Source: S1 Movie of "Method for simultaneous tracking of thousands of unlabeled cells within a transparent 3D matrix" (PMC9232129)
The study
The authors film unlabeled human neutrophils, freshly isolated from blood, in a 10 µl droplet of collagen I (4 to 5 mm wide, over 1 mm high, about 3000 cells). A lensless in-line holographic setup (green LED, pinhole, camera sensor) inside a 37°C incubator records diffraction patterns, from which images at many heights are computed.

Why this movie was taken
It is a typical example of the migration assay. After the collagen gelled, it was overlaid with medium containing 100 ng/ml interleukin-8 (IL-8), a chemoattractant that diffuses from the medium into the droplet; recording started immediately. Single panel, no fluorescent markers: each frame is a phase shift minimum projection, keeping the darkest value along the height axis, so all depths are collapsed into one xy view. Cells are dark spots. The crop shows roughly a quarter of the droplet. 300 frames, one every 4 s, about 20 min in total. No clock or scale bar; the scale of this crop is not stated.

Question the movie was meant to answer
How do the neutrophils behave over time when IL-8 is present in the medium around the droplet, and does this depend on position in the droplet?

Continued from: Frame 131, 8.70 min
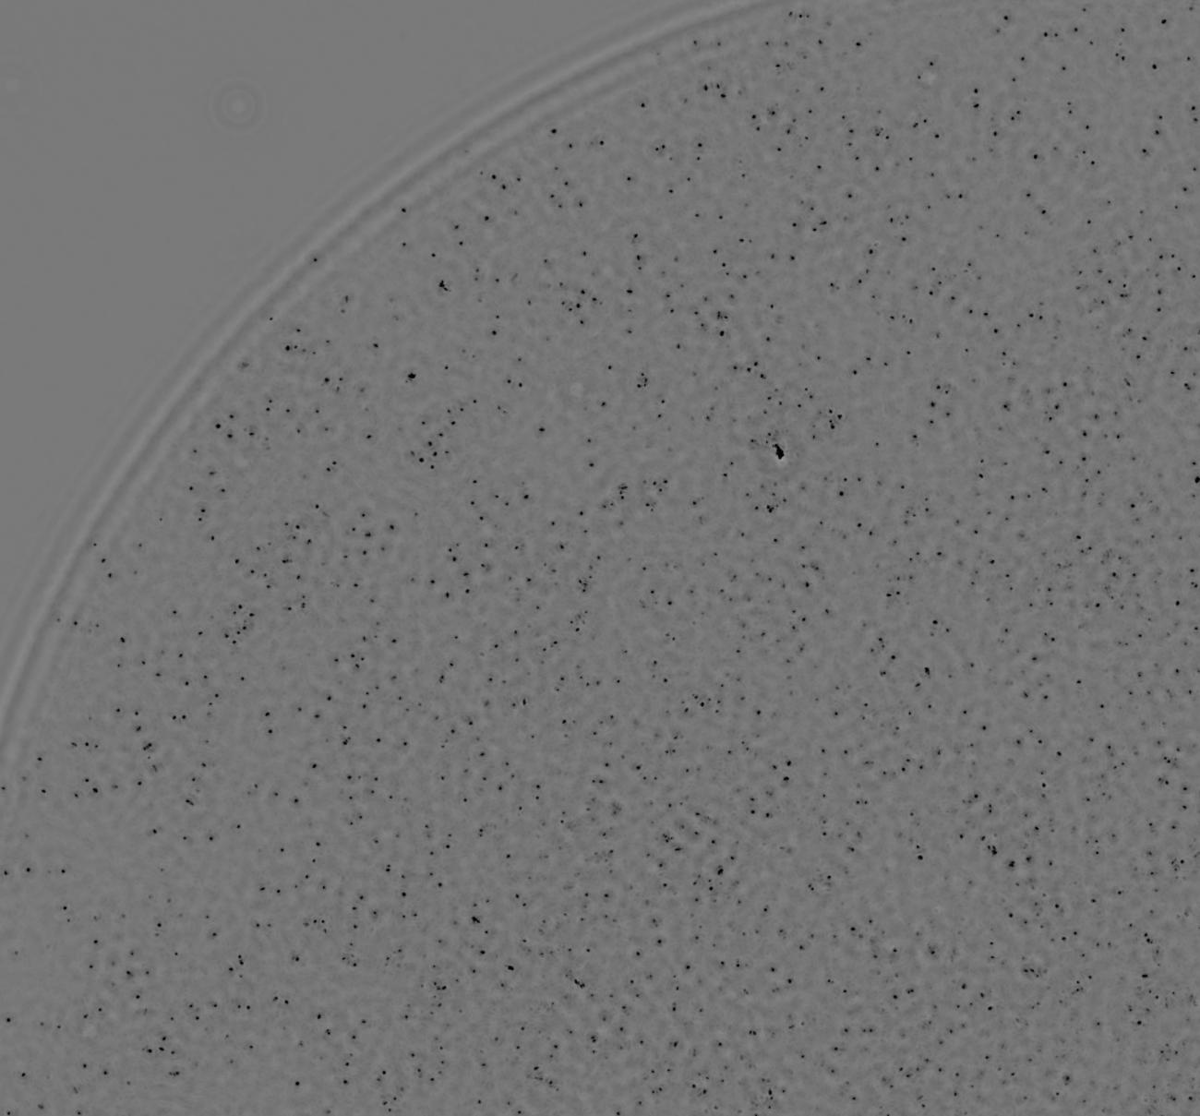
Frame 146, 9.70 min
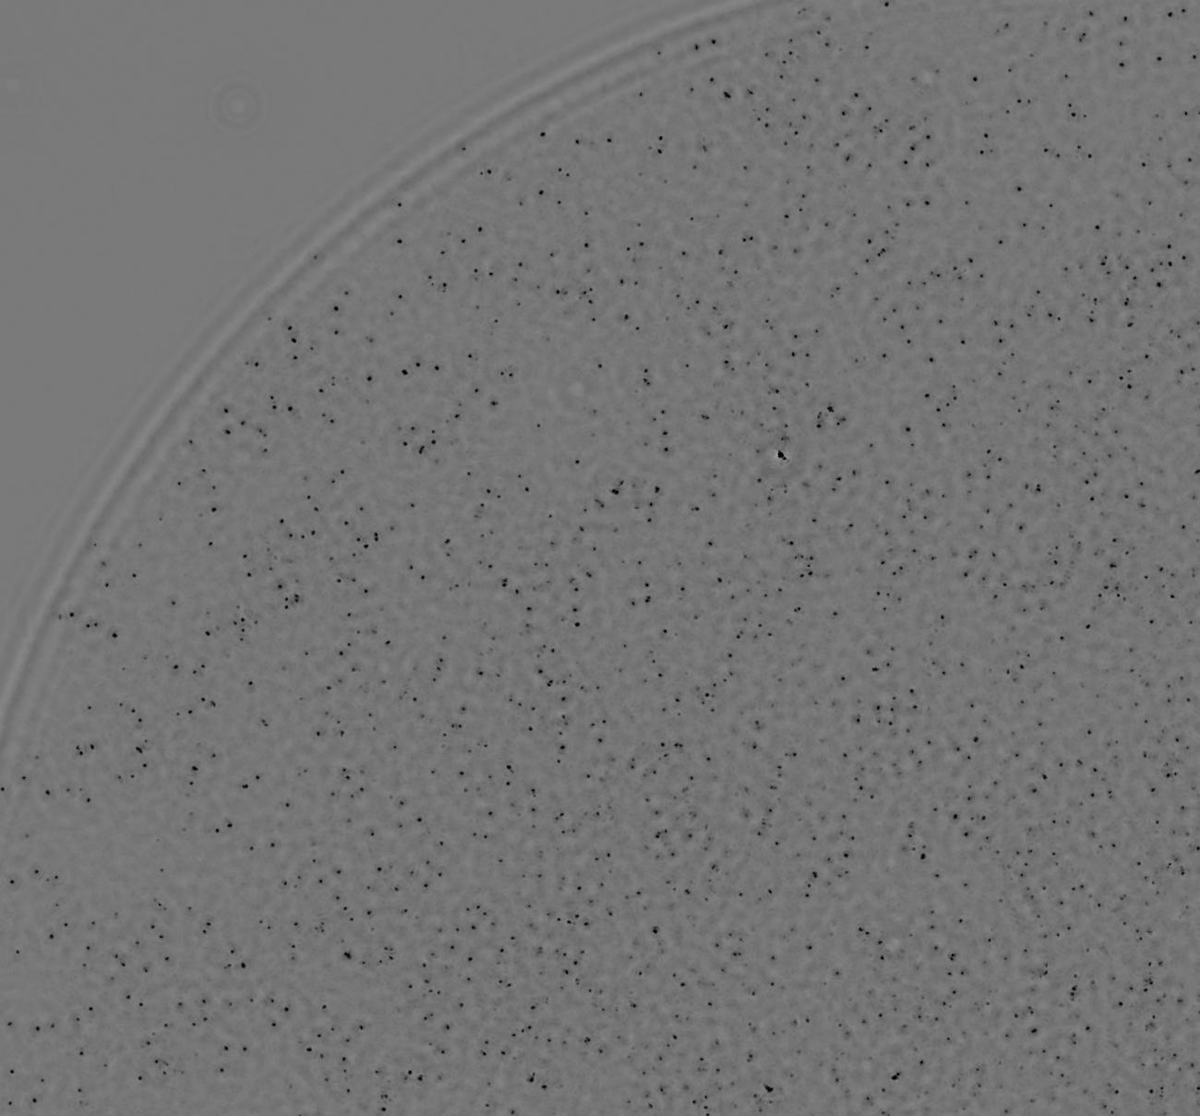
The neutrophils keep streaming outward through the gel while the edge itself shows little net advance. Some 71 to 77% of movers in the belt 0.3 to 1.3 mm inside the rim head outward, drifting about 6 to 8 µm per minute, at undiminished crawling speed. At the very edge only about 57% do. Behind the upper arc the balance is slightly outward, but behind the lower arc outward and inward steps cancel. Cells that reach the gel surface may meet a shallower gradient there, or may turn along the boundary for lack of collagen ahead; the movie cannot separate these.

A lesser bias at the rim than behind it is not what simple attraction strengthening toward the surface would predict, so the visible rim is a poor place to judge guidance. No dense band or depleted zone has formed.

The compact clump behind the upper arc opens into separate spots, so that contact or depth overlap did not mature into a swarm. The deep striped patch also loses its regular pattern within about 30 seconds, supporting optical interference over recruitment.

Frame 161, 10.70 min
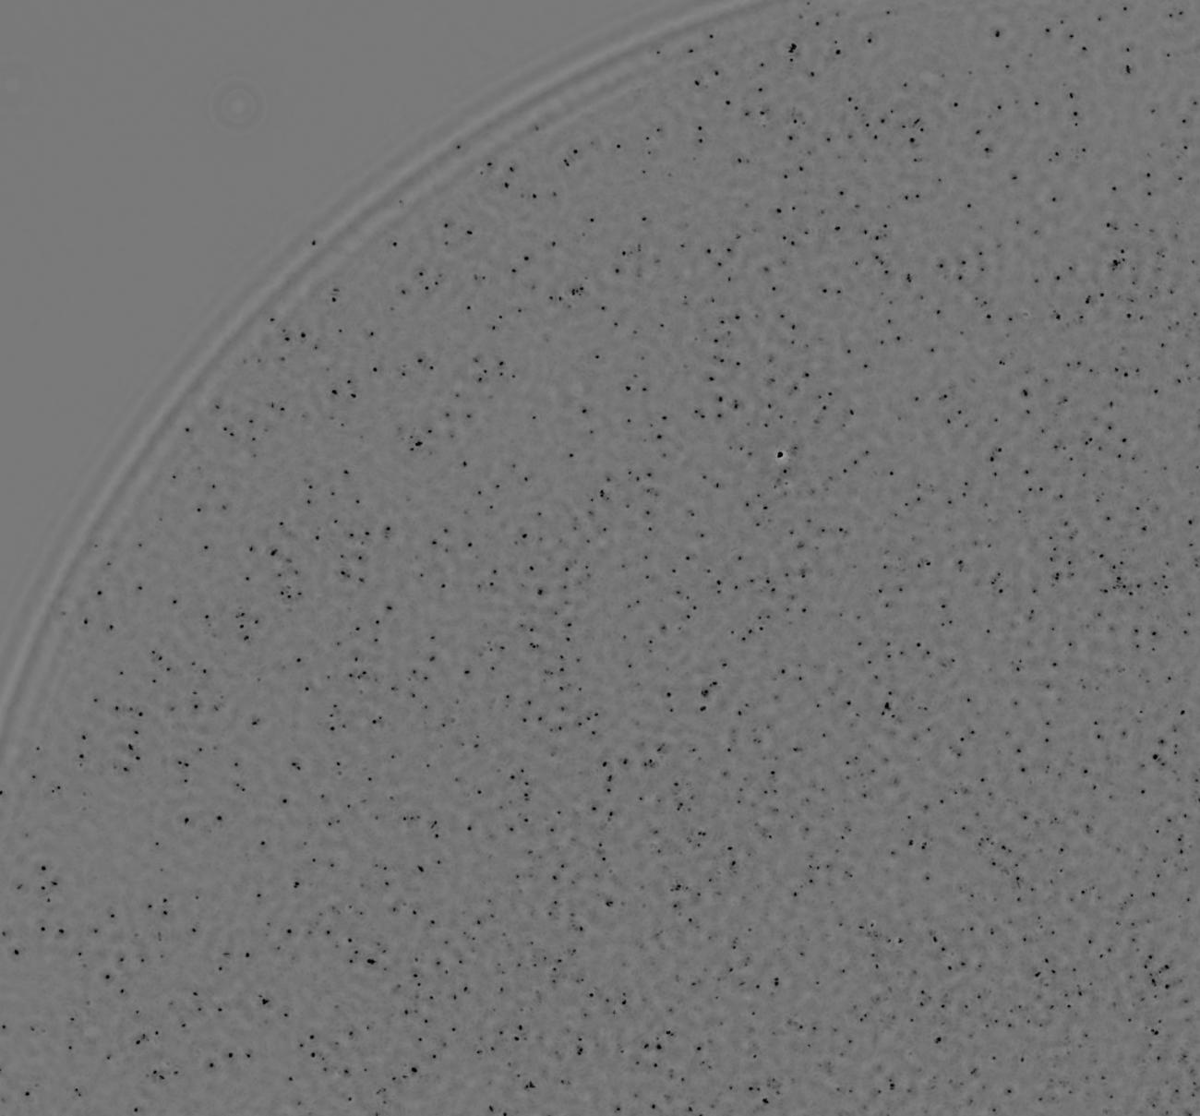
A first neutrophil is crossing the gel's visible rim. Behind the middle of the arc, a cell that had sat on the inner fringe steps about 20 to 25 µm outward and now lies at the rim's brightest line, while the rim stays fixed. Behind it the population keeps its outward bias, with about 71% of movers in the belt 0.3 to 1.3 mm inside the gel heading out. This single crossing is therefore the leading tip of a broad drift rather than an isolated escape.

Other edge cells do not follow as a group. Only about 55% of movers near the rim go outward, and behind the lower arc the steps again cancel, with the foremost cell almost still against the rim. The collagen edge may slow or deflect cells, or the IL-8 gradient may already be shallow there; both remain guesses. No dense band or depleted zone has formed.

Deep in the gel, small groups loosen or tighten and open again without steady growth, and pairs are no closer than chance would give. Such reversible meetings argue against a self-amplifying swarm so far.

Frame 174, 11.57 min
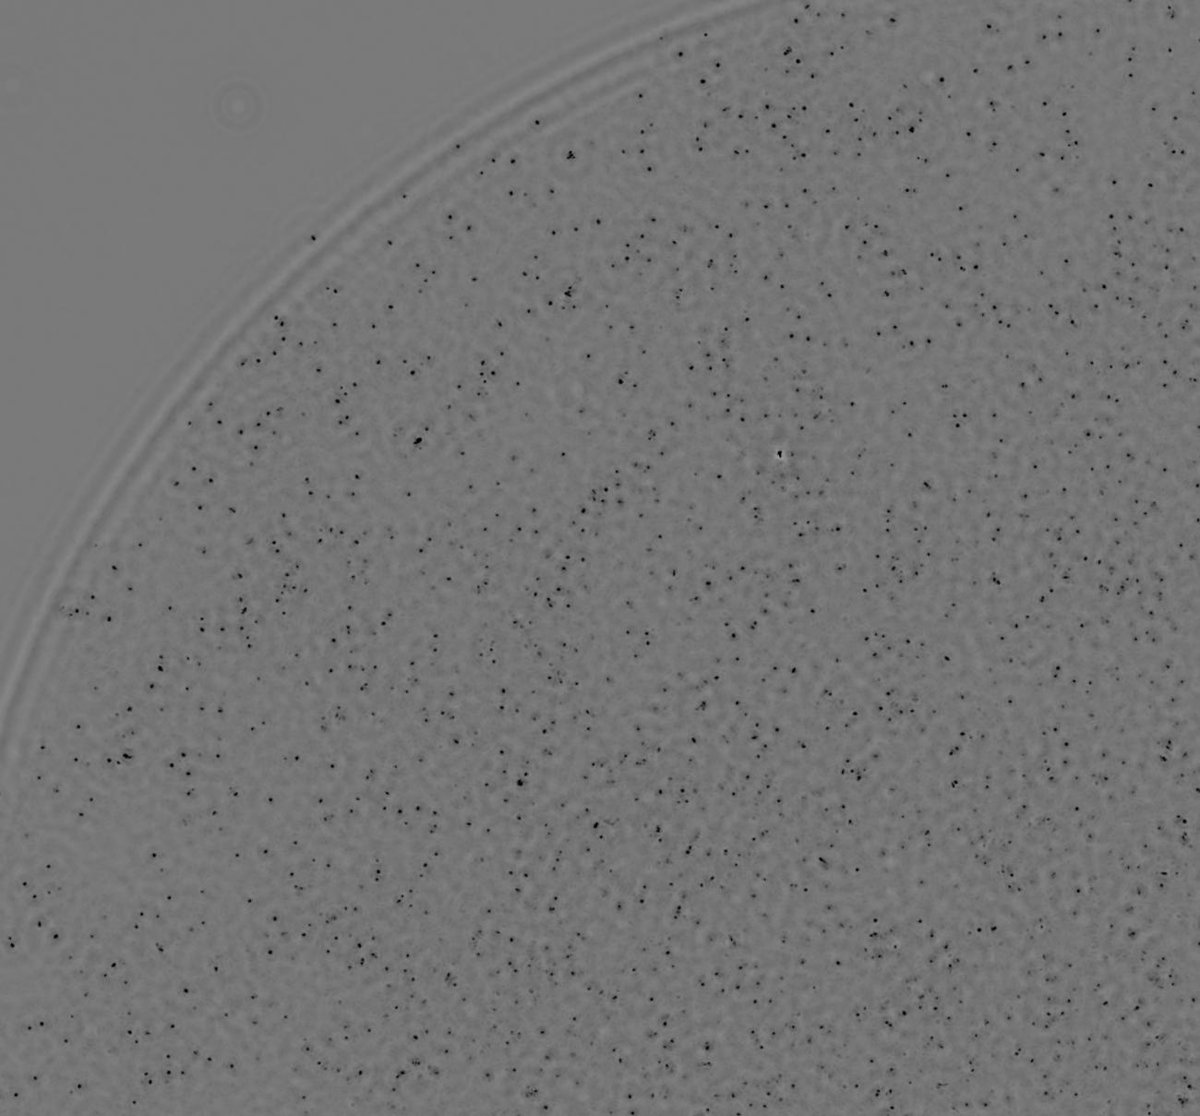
One neutrophil now lies just outside the rim's bright line, and others are arriving behind it. The mid-arc cell gains a little more ground toward the medium, another has come up to the rim along the upper arc, and a third between them holds its place on the inner fringe. Inside the gel, 71 to 74% of movers in the belt 0.3 to 1.3 mm from the rim still head outward at a net 15 to 20 µm per minute, so the supply of outward-moving cells continues.

The edge zone as a whole is almost balanced, about 56% outward, and behind the lower arc more cells step inward than outward apart from one clear leader. Reaching the surface is therefore uncertain for each cell, perhaps because pores and the gel boundary turn many aside. No continuous band or depleted zone has formed.

In the interior, a compact group in the deep upper gel has opened, and below the bright-edged particle a few neighbours draw together within the last 20 seconds or so, with no visible inflow of more distant cells. This is probably another brief contact or overlap at different depths.

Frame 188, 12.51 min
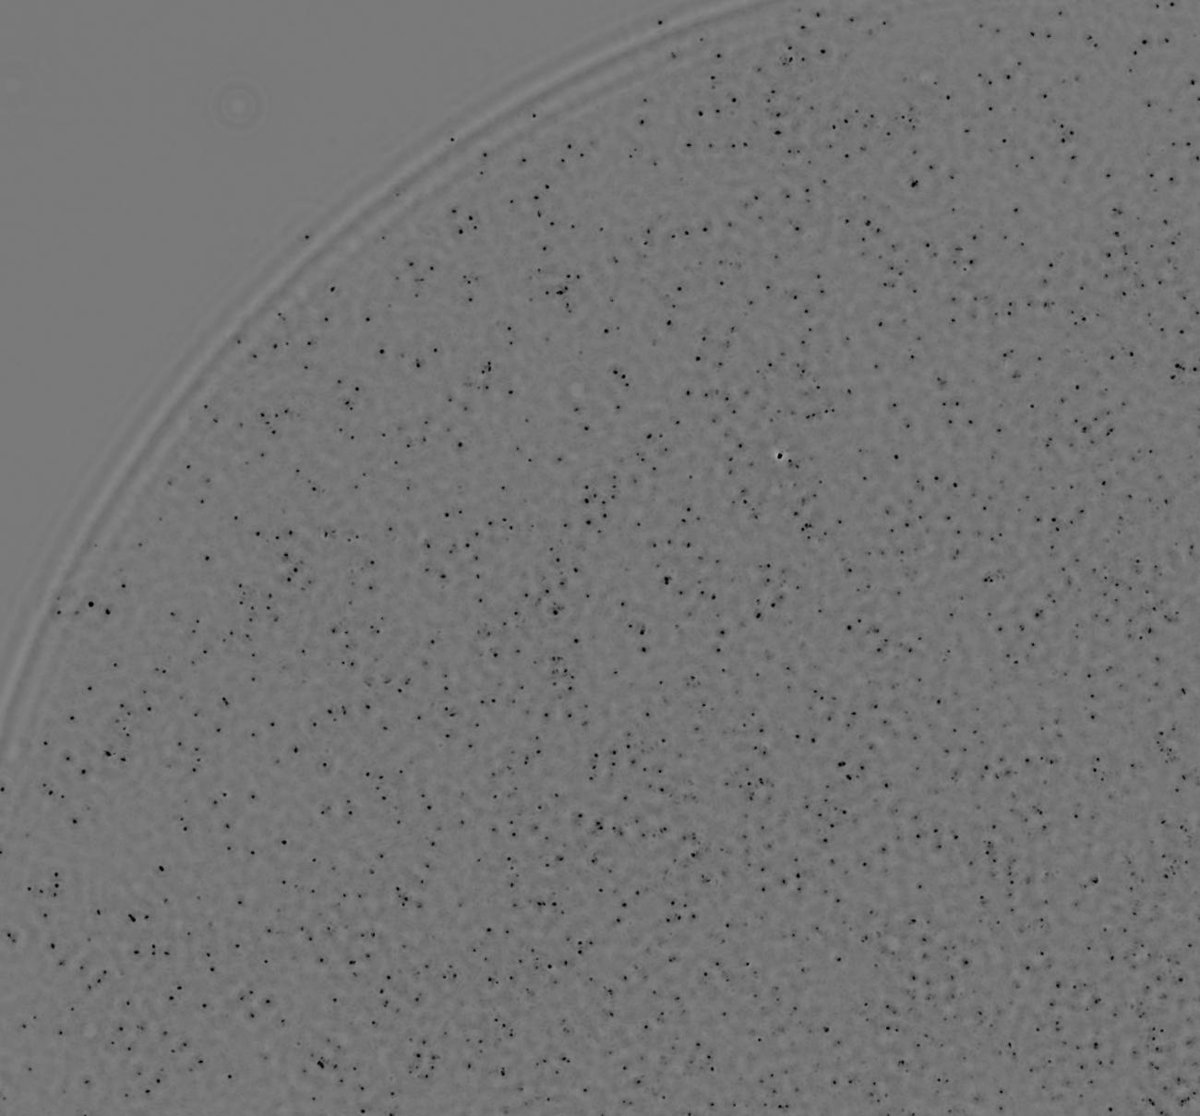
Several neutrophils now break through the gel surface at separate places. On the upper arc one cell steps about 25 to 30 µm across the rim and a second about half as far, the mid-arc cell edges further into the medium side, and behind the lower arc the leading cell makes the longest run, roughly 40 µm up to the rim. The rim and the bright-edged particle stay fixed. These advances fit the same outward guidance seen deeper in the gel, where 72 to 73% of movers still head out. They also show that the edge may delay cells but is not a firm barrier. Whether any has fully left the collagen cannot be judged in projection.

Across the whole edge zone the bias is milder, about 63% outward, so a few leaders account for the visible crossings while many cells beside them wander. No dense band or depleted zone has formed.

Farther inside, the dark spot below the particle disappears within about 20 seconds without recruiting neighbours, which again favours transient contact or depth overlap over swarming.

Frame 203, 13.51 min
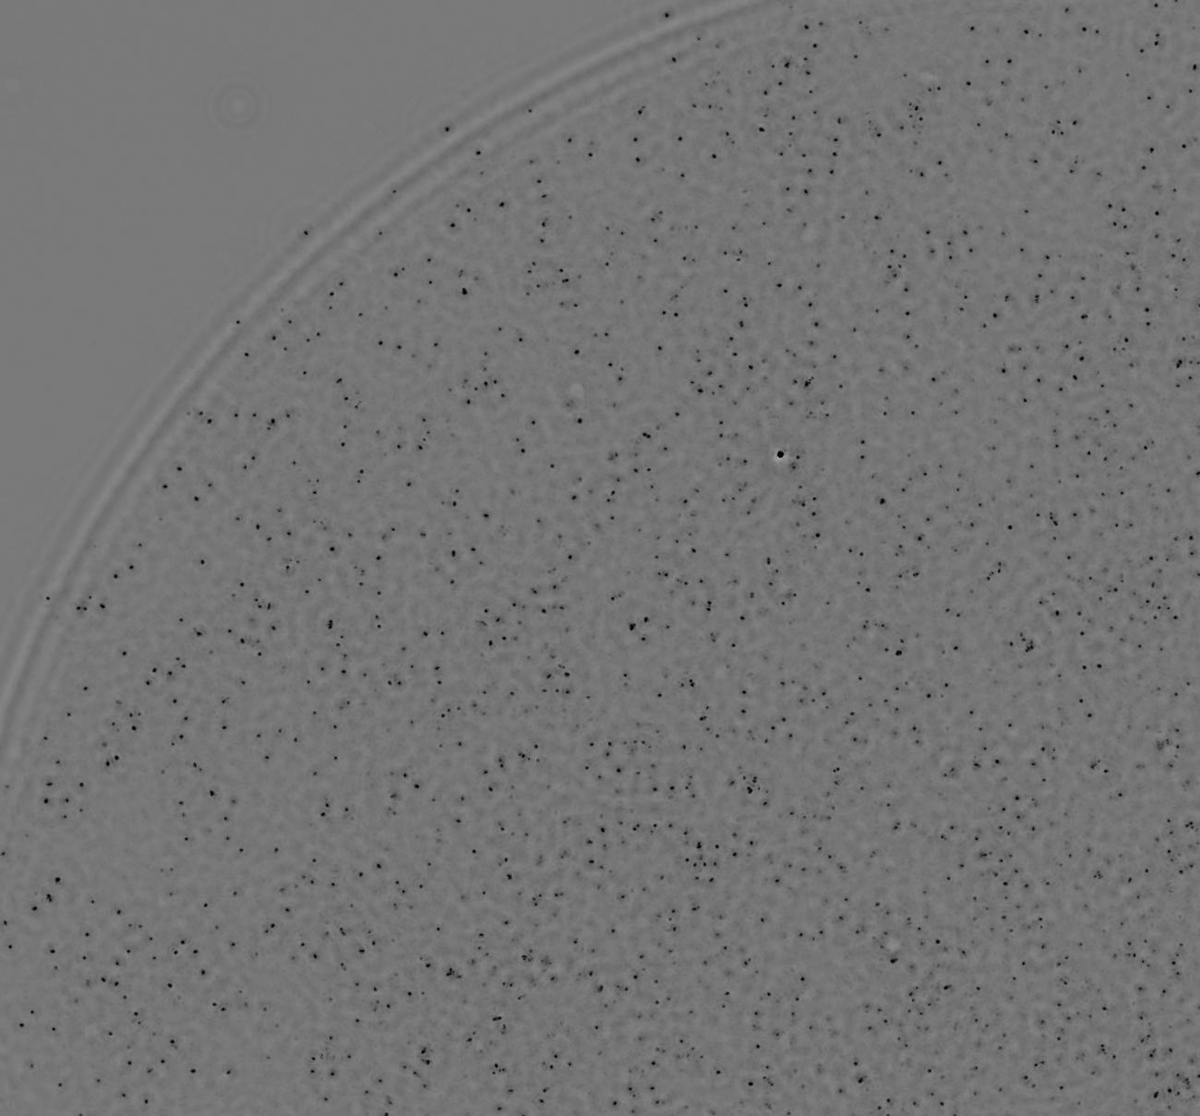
The neutrophils at the gel surface continue outward, in step with the drift of the population behind them. Along the upper arc, a cell already embedded in the rim climbs further across it, and neighbours on either side make smaller outward steps; three now lie past the rim's bright line. Behind the lower arc almost every edge cell moves out, with its leading cell now on the rim. Because the rim and the bright-edged particle stay fixed, the cells are moving through the gel rather than with it.

About 70 to 73% of movers in the belt 0.3 to 1.3 mm inside the gel head outward, and about two thirds of those at the edge. Agreement between the edge and the deeper belt is hard to explain by independent random walks, and fits IL-8 guidance, though steps vary greatly between cells. No dense band or depleted zone has formed. Near the centre the preference is weaker, about 60%.

Two small groups below the particle stay recognisable longer than most earlier meetings, but their members keep shifting and they do not visibly grow. Without recruitment they are not evidence of a swarm.

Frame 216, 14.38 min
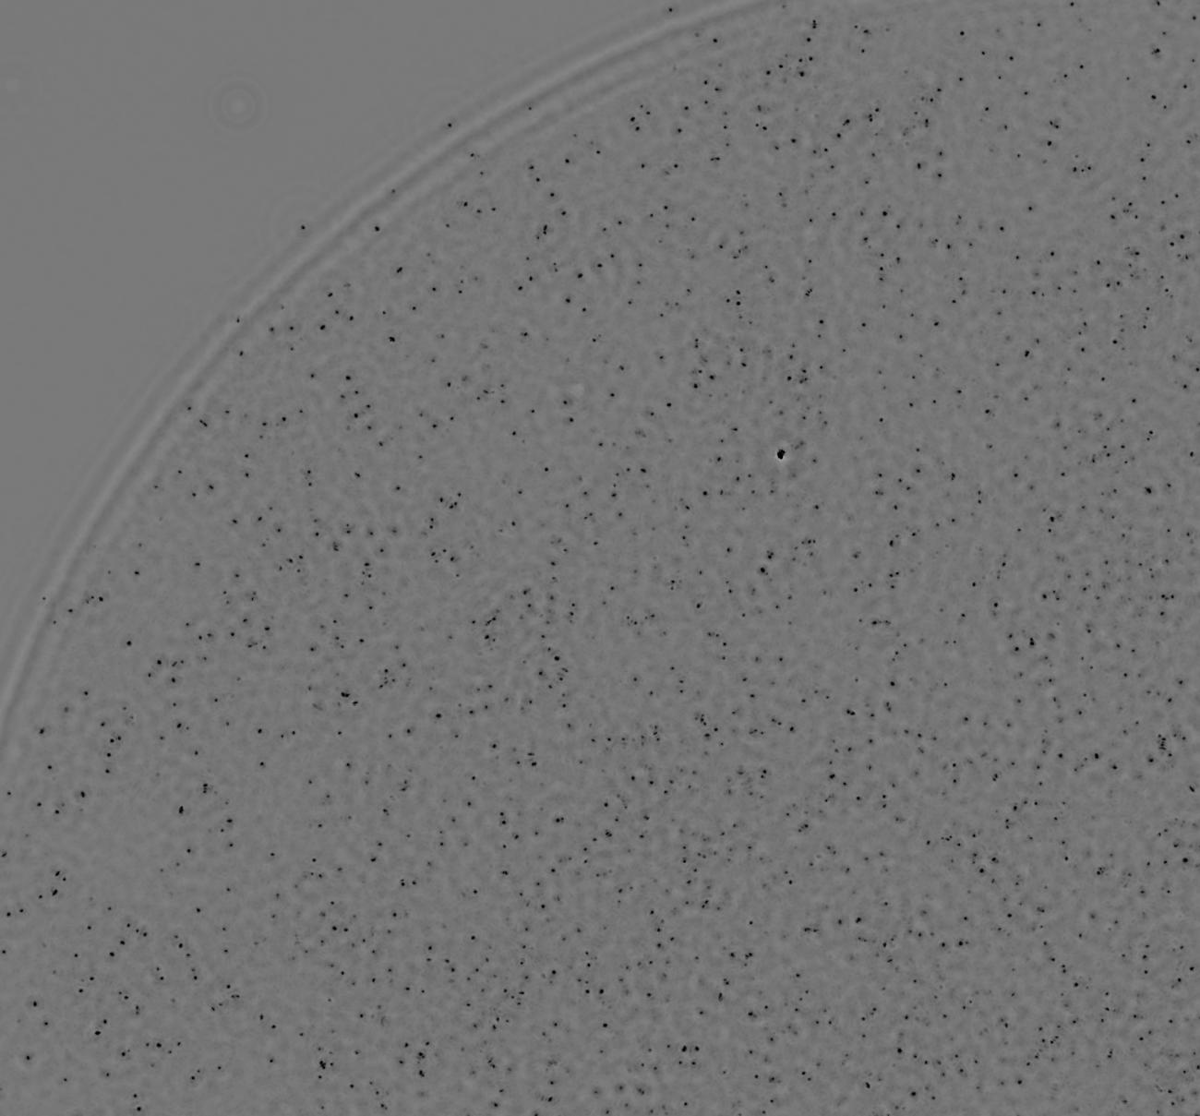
The neutrophils are still drifting outward through most of the gel, and inching across its edge. About 71 to 72% of movers in the belt 0.3 to 1.3 mm inside the rim head outward, as do about two thirds near the edge. Behind the lower arc the leading cell and a follower gain a little ground, and the mid-arc cell outside the rim moves a little farther into the medium, while others just inside the middle of the arc end almost where they began. Uneven progress suggests that an IL-8 gradient biases each cell's own pseudopod choice, while collagen pores and the gel edge probably set how far it gets.

The outer 0.3 mm of gel, with the rim, now holds roughly a fifth more cells than early in the recording. That is a slow enrichment without a sharp band, as a modest drift should produce.

Deeper in, the compact pair below the bright-edged particle gives way to scattered spots. In the lower interior, cells gather into a loose patch that reaches about twice the local density by the end of the interval, too recently to tell recruitment from chance.

